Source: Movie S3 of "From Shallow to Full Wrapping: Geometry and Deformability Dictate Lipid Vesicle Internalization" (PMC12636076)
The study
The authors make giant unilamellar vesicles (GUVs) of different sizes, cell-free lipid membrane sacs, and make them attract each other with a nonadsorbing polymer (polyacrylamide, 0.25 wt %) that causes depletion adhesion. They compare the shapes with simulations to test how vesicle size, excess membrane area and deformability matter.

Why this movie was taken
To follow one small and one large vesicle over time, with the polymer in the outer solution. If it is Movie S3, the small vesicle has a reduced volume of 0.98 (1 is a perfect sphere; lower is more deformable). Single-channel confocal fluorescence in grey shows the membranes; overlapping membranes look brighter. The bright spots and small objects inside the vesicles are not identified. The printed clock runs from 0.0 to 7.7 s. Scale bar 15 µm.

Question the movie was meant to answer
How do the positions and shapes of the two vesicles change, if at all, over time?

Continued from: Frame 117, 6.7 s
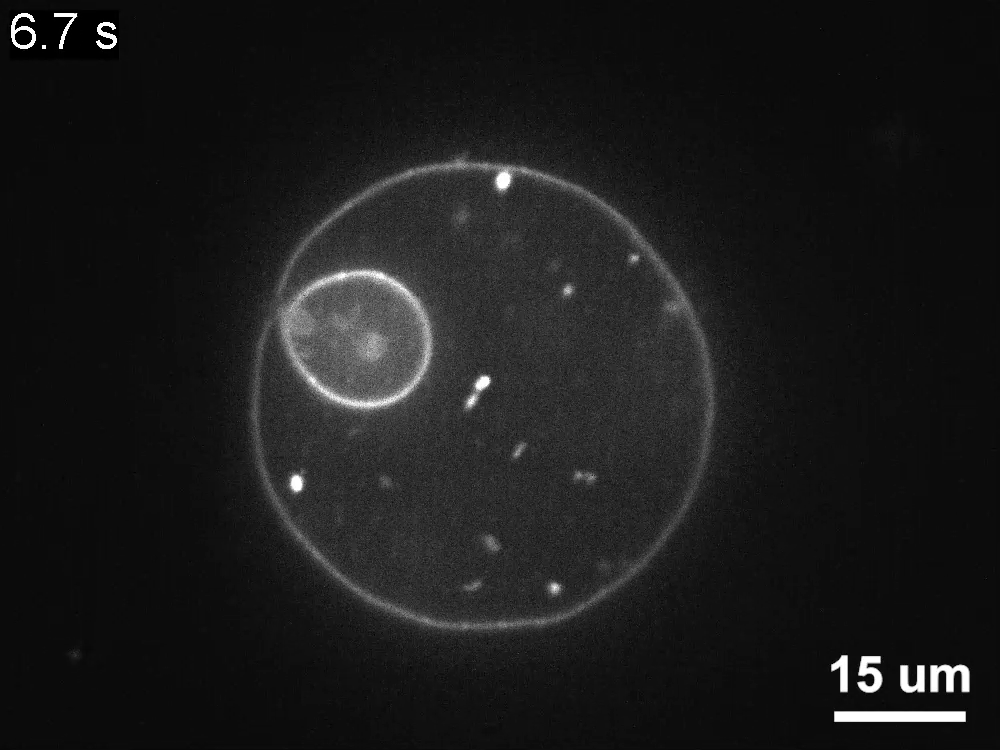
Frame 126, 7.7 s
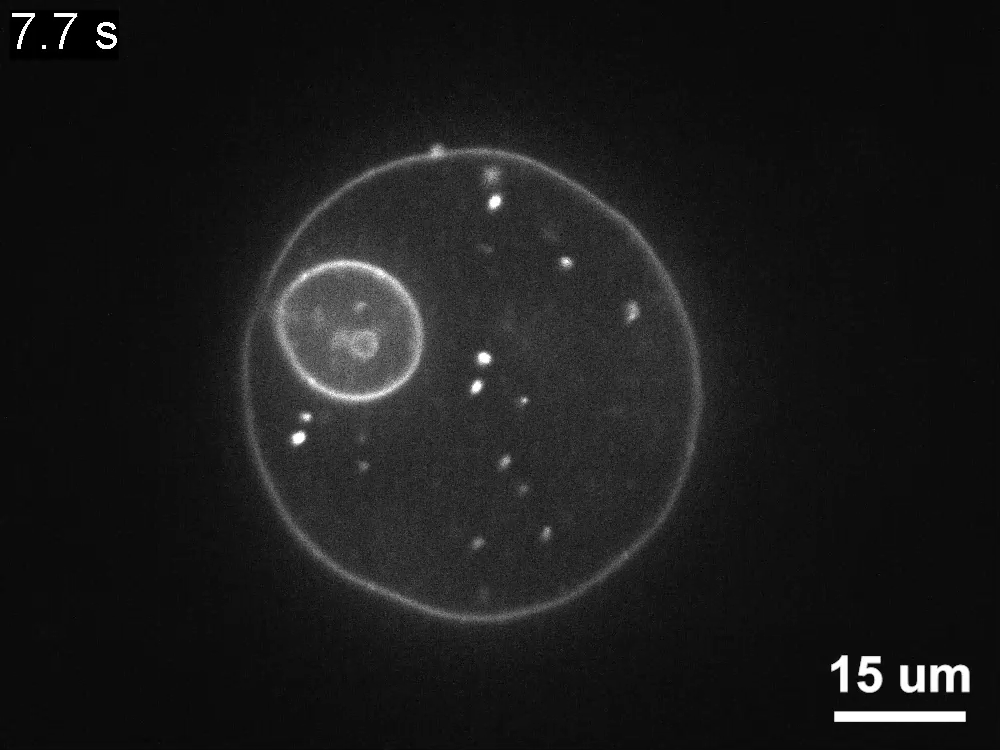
The engulfed state persists to the end of the movie: the large vesicle keeps the small one fully wrapped, just inside its own wall. The bright double rim stays unbroken and neither vesicle changes size measurably, so no unwrapping or fusion is visible. The large vesicle's outline still flattens and rounds in shifting places, now away from the attachment. This supports the earlier inference that some slack remains and that wrapping ended because it was complete.

The small vesicle's corner toward the wall becomes blunter, and a gap of roughly 1-2 µm opens there, bridged only by dim haze. The neck may have lengthened slightly, tilted out of the plane or broken. The trapped ring sharpens again, so a focal shift could also explain the change, and fission remains unproven.

Overall, adhesion carried the pair from touching to engulfed in under 5 s, the larger vesicle supplying most of the deformation and the small one yielding mainly as the mouth closed.

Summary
Each vesicle is a single lipid bilayer that bends easily but hardly stretches. Polymer excluded from the gap between them pushes the two membranes together, so wrapping proceeds while adhesion pays for bending and while spare membrane area remains. From 0.0 to 0.6 s a short touching patch became a clear adhesive contact. The large vesicle then wrapped the nearly round small one, reaching about half of its rim by 2.2 s and passing its equator by 2.7 s. The contact arc lengthened at roughly 6-10 µm/s with no visible stall. Between 3.6 and 4.1 s the mouth narrowed from about 10 to under 4 µm and the small vesicle became teardrop-shaped; the optical plane was leaving the small vesicle's equator then, so the true narrowing was probably less. By 4.4 s, back in plane, the mouth had closed to within resolution. The engulfed state then held to 7.7 s, with no visible unwrapping or fusion. The large vesicle supplied most of the deformation.

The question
The small vesicle moves from beside the large one to inside its outline, becoming fully wrapped in under 5 s and staying there. The large vesicle indents, folds around it, closes its mouth and rounds up. The small vesicle stays close to round, apart from a transient pear and teardrop shape, and ends about 10% longer than wide, with its long axis toward the attachment. The movie answers the question clearly for position and in-plane shape: 0.0 s shows contact, 2.2 s half wrapping, 3.6 s the closing mouth, and 4.7 and 7.7 s the stable end state. It leaves open whether a thin neck survives and exactly when the mouth closed. A single pair also cannot separate the effects of size, spare area and adhesion strength.

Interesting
1. The large vesicle's section shrinks from about 60 to 53 µm across, some 23% in area, more than wrapping a 15-16 µm vesicle should require of a sphere. The focal step at 4.3-4.4 s changes this area by only 2-5%, and a companion recording of another pair shows a similar loss, so a focal slip of that size cannot explain it. It probably began flattened and grew taller: a vesicle 60 µm wide and about 40 µm tall would hold the same volume as the final near-sphere without the small vesicle. Height was not imaged, so the cause is still a guess. Fast z-stacks would give area and volume.

2. The small vesicle deforms most at the closing mouth (3.6-4.1 s), then largely recovers. Even slight spare area may ease neck closure by filling the narrowing mouth. I am confident of the shape change, less so of its size, because the section was off-centre, or of its role. Comparing small vesicles of different reduced volume, or rigid beads of the same size, would test it.

3. The attachment kink fades and a 1-2 µm gap opens by 7.7 s. A neck may have lengthened, tilted out of plane or broken; confidence is low. Photobleaching the inner rim would test lipid exchange through a neck, and diluting the polymer would show whether the small vesicle can escape.

